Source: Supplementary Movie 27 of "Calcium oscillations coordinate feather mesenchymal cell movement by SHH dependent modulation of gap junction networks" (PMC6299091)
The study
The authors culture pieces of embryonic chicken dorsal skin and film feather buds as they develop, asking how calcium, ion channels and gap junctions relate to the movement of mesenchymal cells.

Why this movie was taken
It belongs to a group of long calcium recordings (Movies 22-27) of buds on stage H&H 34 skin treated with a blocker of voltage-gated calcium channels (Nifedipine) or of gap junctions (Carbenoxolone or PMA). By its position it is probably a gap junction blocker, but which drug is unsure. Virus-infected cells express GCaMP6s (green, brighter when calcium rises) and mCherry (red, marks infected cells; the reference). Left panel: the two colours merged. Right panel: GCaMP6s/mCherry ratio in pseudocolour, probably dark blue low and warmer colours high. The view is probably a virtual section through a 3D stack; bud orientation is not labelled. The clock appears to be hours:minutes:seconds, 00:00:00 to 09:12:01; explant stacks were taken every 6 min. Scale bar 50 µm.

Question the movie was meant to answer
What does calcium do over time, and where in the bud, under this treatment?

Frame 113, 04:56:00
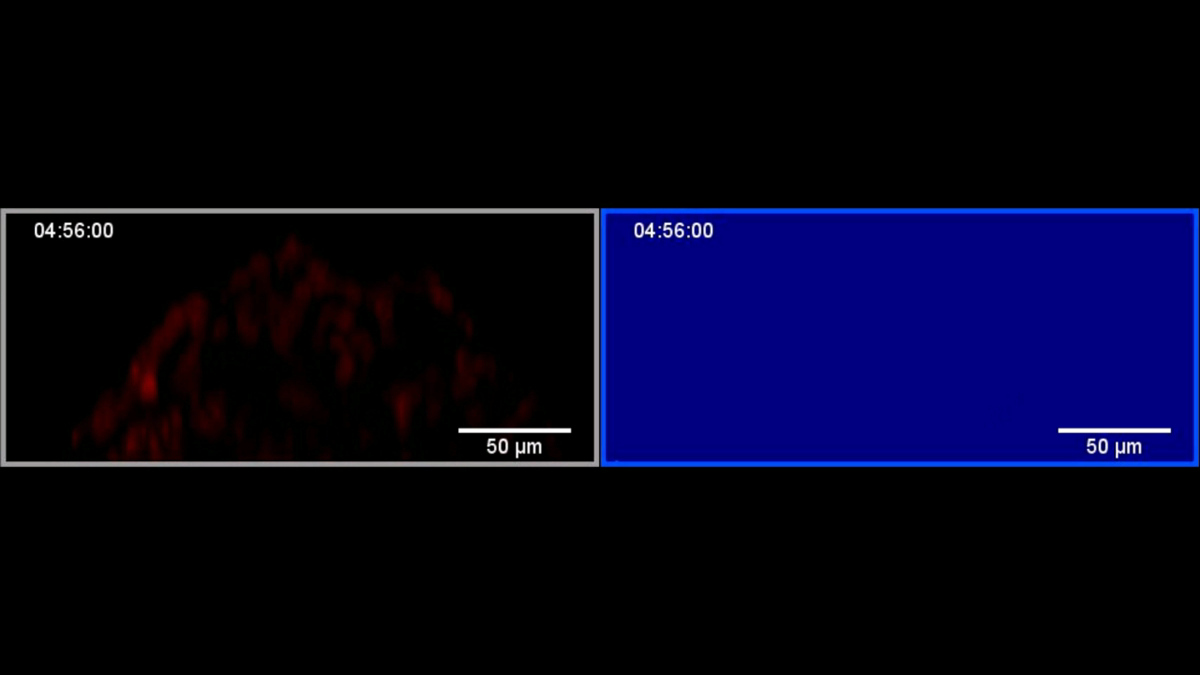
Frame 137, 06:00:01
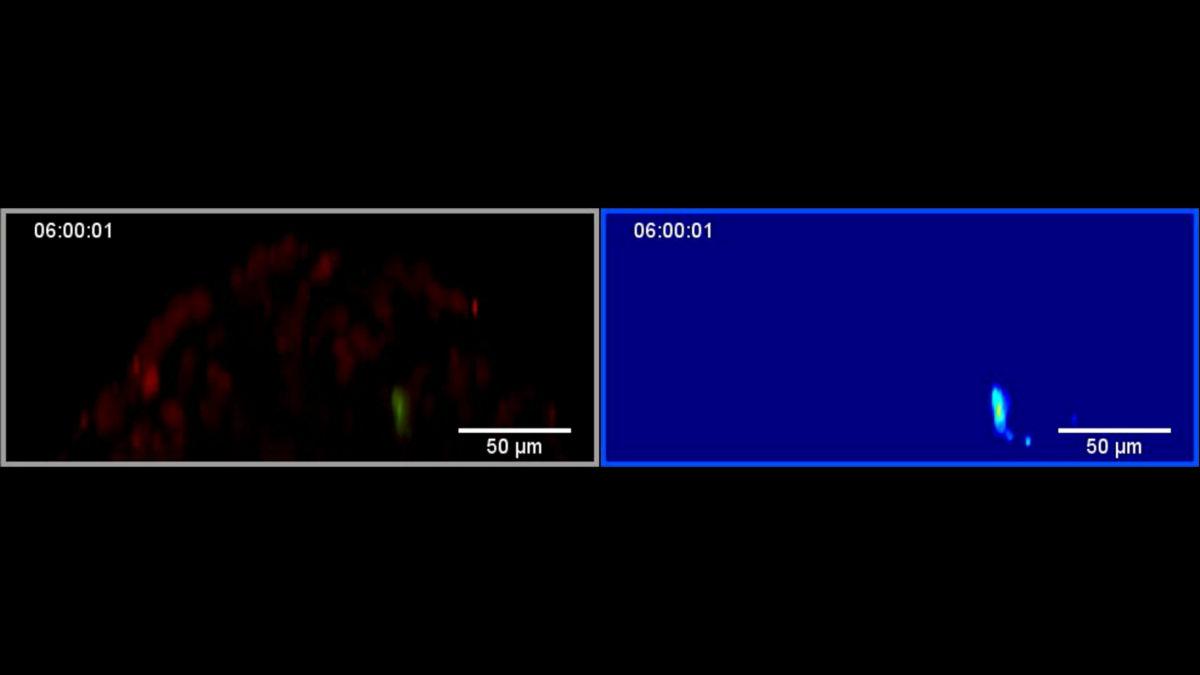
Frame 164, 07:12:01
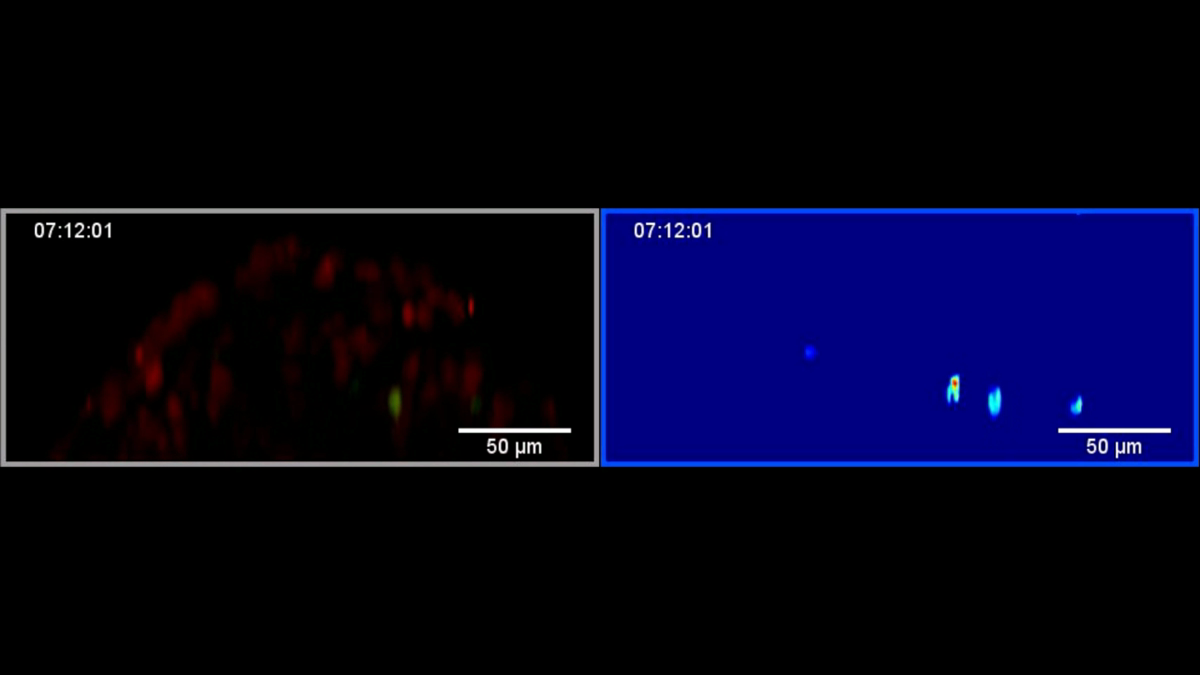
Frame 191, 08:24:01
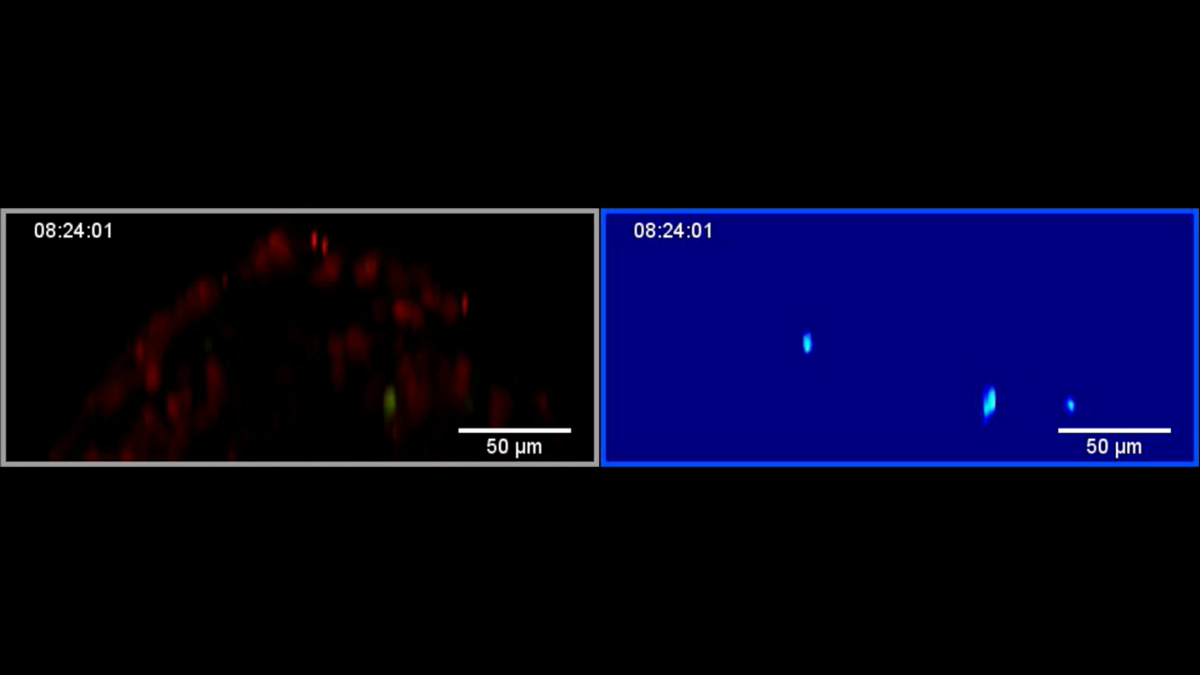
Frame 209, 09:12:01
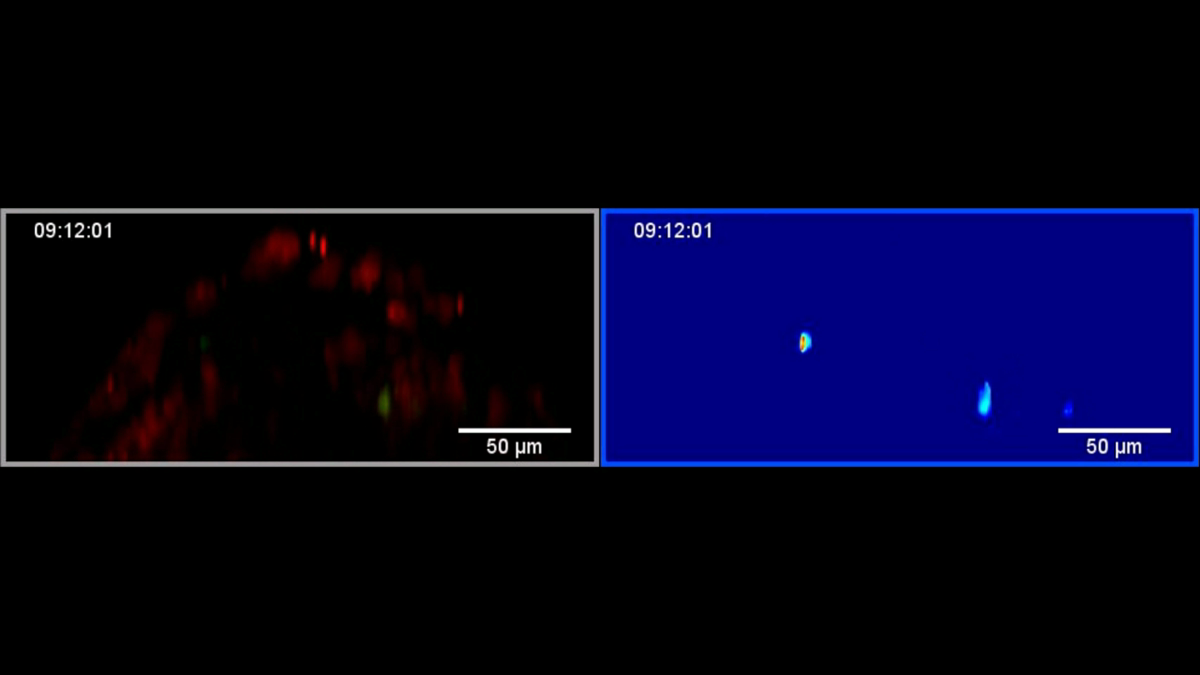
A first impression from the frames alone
One cell passes from a single recoverable calcium transient to a plateau of about 3.5 h. Seen: the ratio rises in one stack at 04:24 and returns to its floor. It rises again within about 4 µm by 05:44, and the cell never visibly recovers through 09:12, while its profile shortens and its mCherry stays visible. Known: GCaMP6s decays in seconds, so an elevation kept over many stacks needs sustained or frequently repeated calcium elevation. Inference: the cell may have lost clearance or gained persistent entry, for example from a leaky membrane, open hemichannels, store-operated entry, or loss of the neighbours that normally buffer it through gap junctions. A long life with calcium high is odd for simple lysis, because mCherry would be expected to leak out. The cell could also be a local source that later excites its neighbours.

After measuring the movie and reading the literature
One drug-treated cell switched to long-lasting high calcium
In one chick feather bud treated with PMA, one mesenchymal cell had a calcium rise of about half an hour that it recovered from, and about 1.5 hours later its calcium signal rose again and was high in every image for the last 3.2 hours, while it kept its red marker.

Feather bud mesenchyme normally lights up as a broad zone of high calcium. In this movie the bud was treated with PMA, used as a gap junction blocker, and only isolated cells light up. The first reader picked one that seemed to flash, recover, and later stay on.

What is missing comes first. No death dye, fast imaging, washout or second PMA bud exists in these files, so the cause is untested. The claim rests on 1 cell in 1 bud; of 4 lasting foci in this section, only this one had an earlier detected event.

For that cell the sequence holds. In Movie 26, the orthogonal section, its red marker can be followed through the silent hour. Calcium rises irregularly from about 03:52, peaks at 04:24, is at baseline from 04:40 to 05:36, and is high in 25 of 25 stacks from 06:00 to 09:12. In the side view the 04:24 and 06:00 signals lie at one place.

Details change. The first rise lasts about half an hour, not one stack. The event at 05:44 is mostly a second body about 5 µm away, gone by 06:24, and most of the apparent shortening is its loss, although slight compaction follows.

Is a long elevation strange here? Less than it appeared. Six small windows of untreated mesenchyme stay high for hours. Tracks of at least 25 stacks were 2 of 142 with Cyclopamine, 1 of 346 in control and 0 of 8 with nifedipine. The control count does not support long single-cell states, but the tracker fails in that crowded zone. The paper's Fig. 5a shows an apparently persistent focus under Carbenoxolone.

I lean to a cell holding the tissue's slow high-calcium state without its neighbours, at about 45%. It keeps mCherry after 06:00 and moves 14.8 µm, as red patches elsewhere do (12.3-18.2 µm). Against this, mCherry fell from 65 to about 48 in the silent gap, and the signal is flat and unrecovered, so slow injury remains at about 30%; calcium-loaded injured cells are known. Stacks 8 min apart cannot separate a plateau from repeated spikes. PMA also activates PKC, and a reviewer objected to its specificity, so gap junction loss cannot be assigned as cause.

The authors report 'sparse' or 'mosaic' transients under PMA; in the passages read I found no duration for a single cell. The image of Supplementary Fig. 6d, which plots this experiment, could not be opened. Six searches found no identical report.

Verdict: a real sequence in one cell, partly misdescribed, with its cause open.

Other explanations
1. Injured or slowly dying cell with calcium overload (photodamage, PMA toxicity), about 30%. For: compact green body, some shrinkage, flat signal, no recovery before the end, mCherry 65 to 47 before the plateau. Lasting calcium load occurs in injured GCaMP neurons (PMC11232372). Against: mCherry nearly constant after 06:00, moves with the tissue, earlier rise fully recovered. Untested: no death dye. The reply to reviewers reports no TUNEL rise with Carbenoxolone or Mefloquine, but PMA is not in that sentence.
2. A PMA effect through PKC on channels and not through gap junctions, about 15% as main cause and overlapping with the others. For: a reviewer called PMA unspecific and 500 nM excessive; the paper concedes PKC effects other than gap junction inhibition. Against: long foci with other drugs. Untested.
3. Two different cells at 04:24 and 06:00, about 10%. For: the sections are 18 µm thick, and mCherry changed in the gap. Against: continuous XY track and matching XZ position. The 05:44 lobe probably is a second cell or a process.
4. Autofluorescent debris or imaging artefact, under 5%. Against: red does not rise with green at the plateau (49 to 46), green returned to 1-3 for an hour, two sections agree. For: red rose slightly, 65 to 73, during the first event.

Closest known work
Nearest: PMC6299091 (source; passages, figures and supplements opened). Same bud; isolated 'sparse' or 'mosaic' transients under PMA are reported. Left as new: that one of these cells recovered from a first rise and later stayed high for 3.2 h, in one cell. 
PMC11232372 (opened, passages): same, lasting calcium load in individual GCaMP6s cells of living tissue, tied to injury; differs, injured mouse brain slices with a death dye; no preceding recovered transient seen in passages read. 
PMC11161087 (opened, passages): gap junction blockers in chick skin explants; about bud patterning, no calcium time course in passages read. 
PMC8601605 (abstract only): Drosophila wing disc, spikes to waves in gap-junction-coupled populations; hours-long plateaus not mentioned. 
PMC4980486 (abstract only): slow intercellular calcium waves in wing discs; multicellular. 
No identical report in six searches, which match titles and abstracts only.

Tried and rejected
First blob detection masked out the plateau cell because bright pixels were taken for labels; redone in a check. The first duration statistic counted always-bright panel edges in the control and nifedipine movies, so its nifedipine median of 70 stacks is discarded; static pixels were removed in a check. Linked control tracks break up in the crowded zone (median 1 stack), so they support neither long nor short single-cell elevation. The higher-threshold main track starts at 05:44 because it links the lobe. The bud-wide mCherry reference (150 in every stack) is constant, probably set by the panel frame, and unused, so bleaching of mCherry was not corrected. Single-stack duration was rejected; a purely gradual shortening was rejected, though slight compaction remains. Whether the cell later excited its neighbours was not tested.

